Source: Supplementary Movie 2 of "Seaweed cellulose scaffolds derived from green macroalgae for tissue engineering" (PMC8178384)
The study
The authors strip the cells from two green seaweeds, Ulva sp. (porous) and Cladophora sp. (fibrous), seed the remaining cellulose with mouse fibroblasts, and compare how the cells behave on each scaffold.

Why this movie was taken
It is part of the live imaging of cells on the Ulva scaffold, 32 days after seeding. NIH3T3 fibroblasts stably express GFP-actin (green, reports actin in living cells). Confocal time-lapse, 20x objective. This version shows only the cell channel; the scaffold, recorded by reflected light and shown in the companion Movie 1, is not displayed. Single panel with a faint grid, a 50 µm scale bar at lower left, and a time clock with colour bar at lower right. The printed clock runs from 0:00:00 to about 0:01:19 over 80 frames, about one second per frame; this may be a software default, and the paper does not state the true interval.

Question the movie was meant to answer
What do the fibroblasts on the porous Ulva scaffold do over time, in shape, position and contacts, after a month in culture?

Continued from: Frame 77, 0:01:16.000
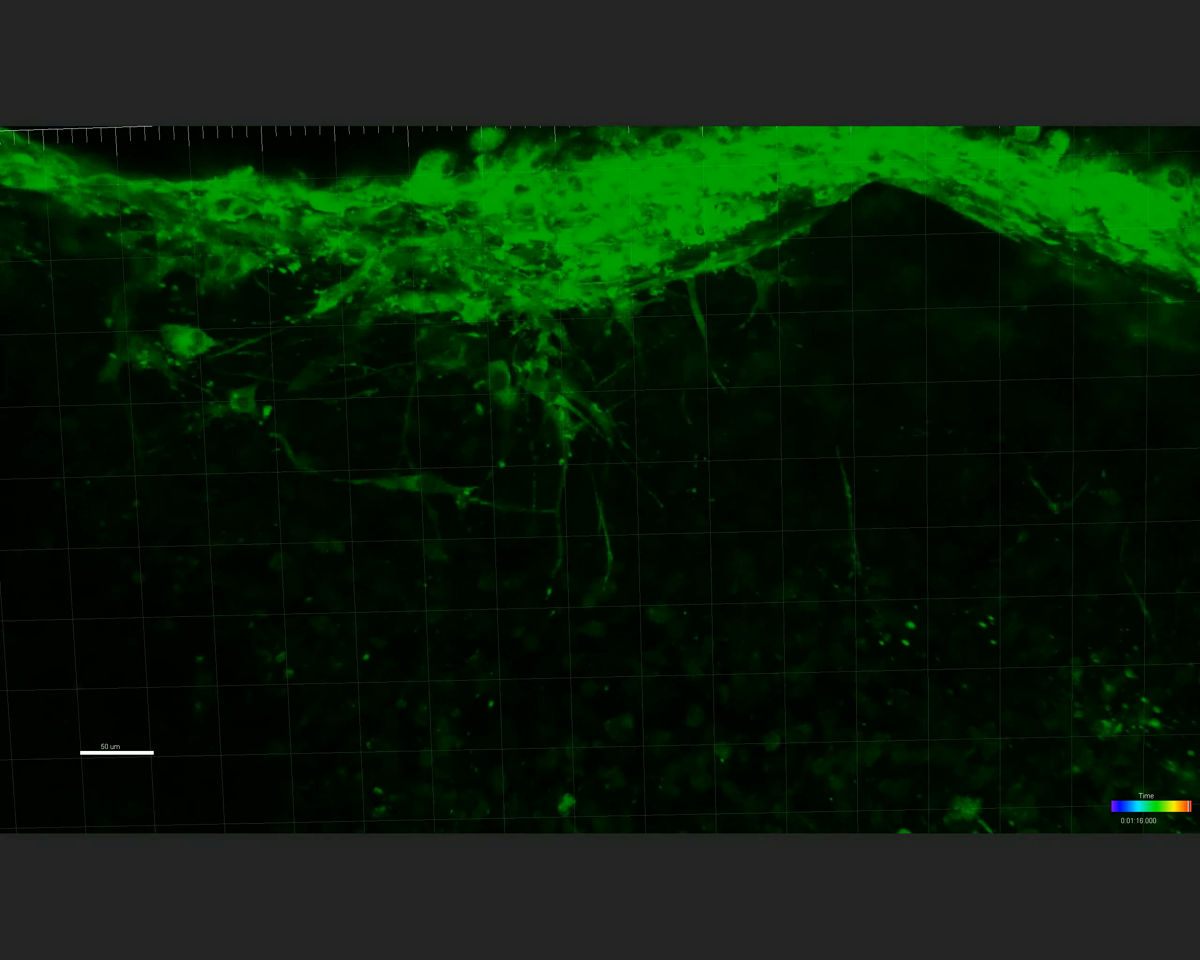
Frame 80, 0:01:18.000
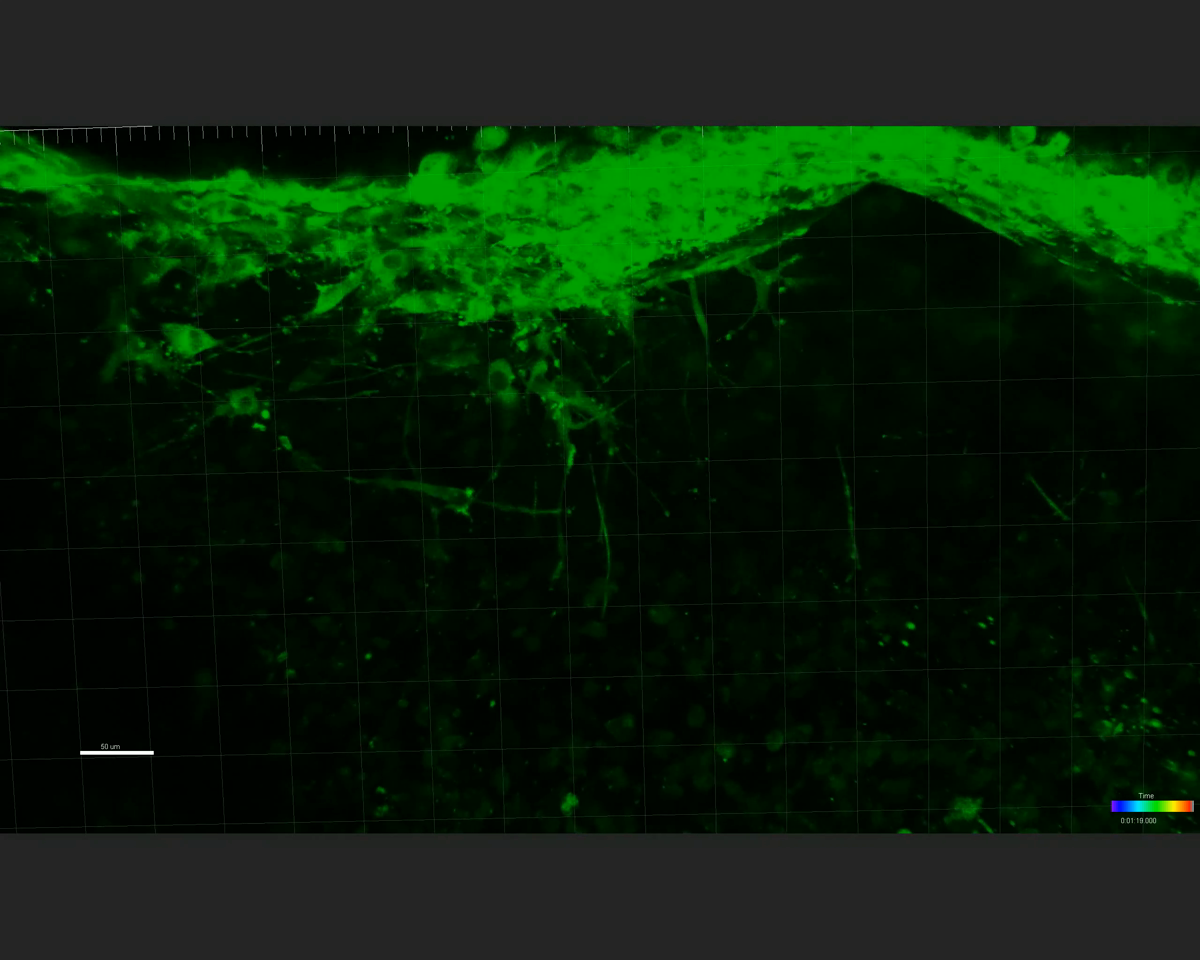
The migrating fibroblast keeps moving and may be starting to release its rear. Its body slides roughly 10 µm closer to the bright front swelling, which hardly advances, so the cell narrows and bunches behind its front. The curved tail's tip begins to follow, then in the last frame the tail dims along most of its length, leaving an actin-bright clump near the old tip but nearer the body. Weakened rear adhesions under actomyosin tension could do this; one frame cannot show whether the tail has truly let go. The leading process persists and now just crosses the star-shaped cell's long process; GFP-actin cannot show whether they adhere.

That long process gains a bright, thickened stretch near its base as its tip pulls back or fades by about 10 µm, while its neighbour reaches roughly 15 µm farther. These opposite changes suit independent remodelling better than one uniform focus shift.

The isolated strand holds its length. The branched cell at the band's margin partly fades and then returns in place although the scaffold hardly changes, so a thin cell may flex in and out of the section on its own.

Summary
NIH3T3 fibroblasts move by assembling actin at the front, gripping matrix and contracting actomyosin behind. On bare cellulose they probably grip adsorbed or secreted matrix. Throughout the movie, a crowded band persists, with actin strands along much of its smooth inner margin and slender processes reaching into sparser ground. Most spread and spindle cells there at 0:00 are gone by 0:06, mainly because the optical section left them: the scaffold in the companion recording changes texture just as fast. By 0:09 the scaffold has almost settled and the last of these cells round up, then vanish. One anchored cell becomes star-shaped (0:25), then clumped (0:35). From 0:45 to 1:06 it sends out new processes with advancing actin-bright tips, while other cells and strands fill in near the band over a nearly steady scaffold. From 1:06 to 1:16, one fibroblast's body moves about 40 µm from its curved tail, which dims by 1:19. By then GFP-actin is brighter and more cells show along much of the band, through growth, crowding or overlap.

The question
Largely. After a month, the fibroblasts still hold a dense, aligned community and polarised shapes (0:00, 0:35, 1:19), and they still remodel. The clearest migration is at 1:06-1:16, processes extend step by step at 0:45-1:16, and neighbouring processes of the star-shaped cell change in opposite directions by 1:19. Processes link cells to the band (1:04-1:06) or cross one another (1:16-1:19), but GFP-actin cannot show whether they adhere. Drift and changing depth make the losses and apparent separations at 0:00-0:06 uncertain. Afterwards the section creeps only slowly and never returns to its first depth, so cells appearing late are not simply the lost ones coming back into focus. No division is visible, cell death is not established, and without a trustworthy interval no speed can be given. The cell channel alone does not show how movement relates to individual pores.

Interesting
The band's two margins differ: rounded cells recur on the outer edge from the start (0:00-1:19), while long processes dominate the inner one. In the companion recording, the outer edge faces scaffold-free space and the inner one faces scaffold. Weaker attachment on the open side is therefore a likely cause, though mitotic rounding is possible. I am fairly sure of the difference and moderately sure of this explanation. Live DNA and death dyes, with paxillin staining, would test it.

Parallel actin strands follow the smooth, arched inner margin from start to finish. The arch borders a weakly reflecting patch of scaffold. The fibroblasts may bridge a hollow under shared tension, as fibroblasts filling scaffold pores behave like tensioned chords [PMC3764044], or simply follow an edge. I am fairly sure of the alignment, less of tension. Laser cutting of the margin, myosin inhibition and depth-resolved scaffold images would separate these.

Clusters of small bright fragments far from the band keep their arrangement and drift with the scaffold, while nearby cells disappear. They seem lodged in it and could be membrane left by retracting or dead cells, or scaffold autofluorescence. I am confident that they persist, not what they are. Unseeded scaffold, spectral imaging, and membrane and annexin V labels would identify them.

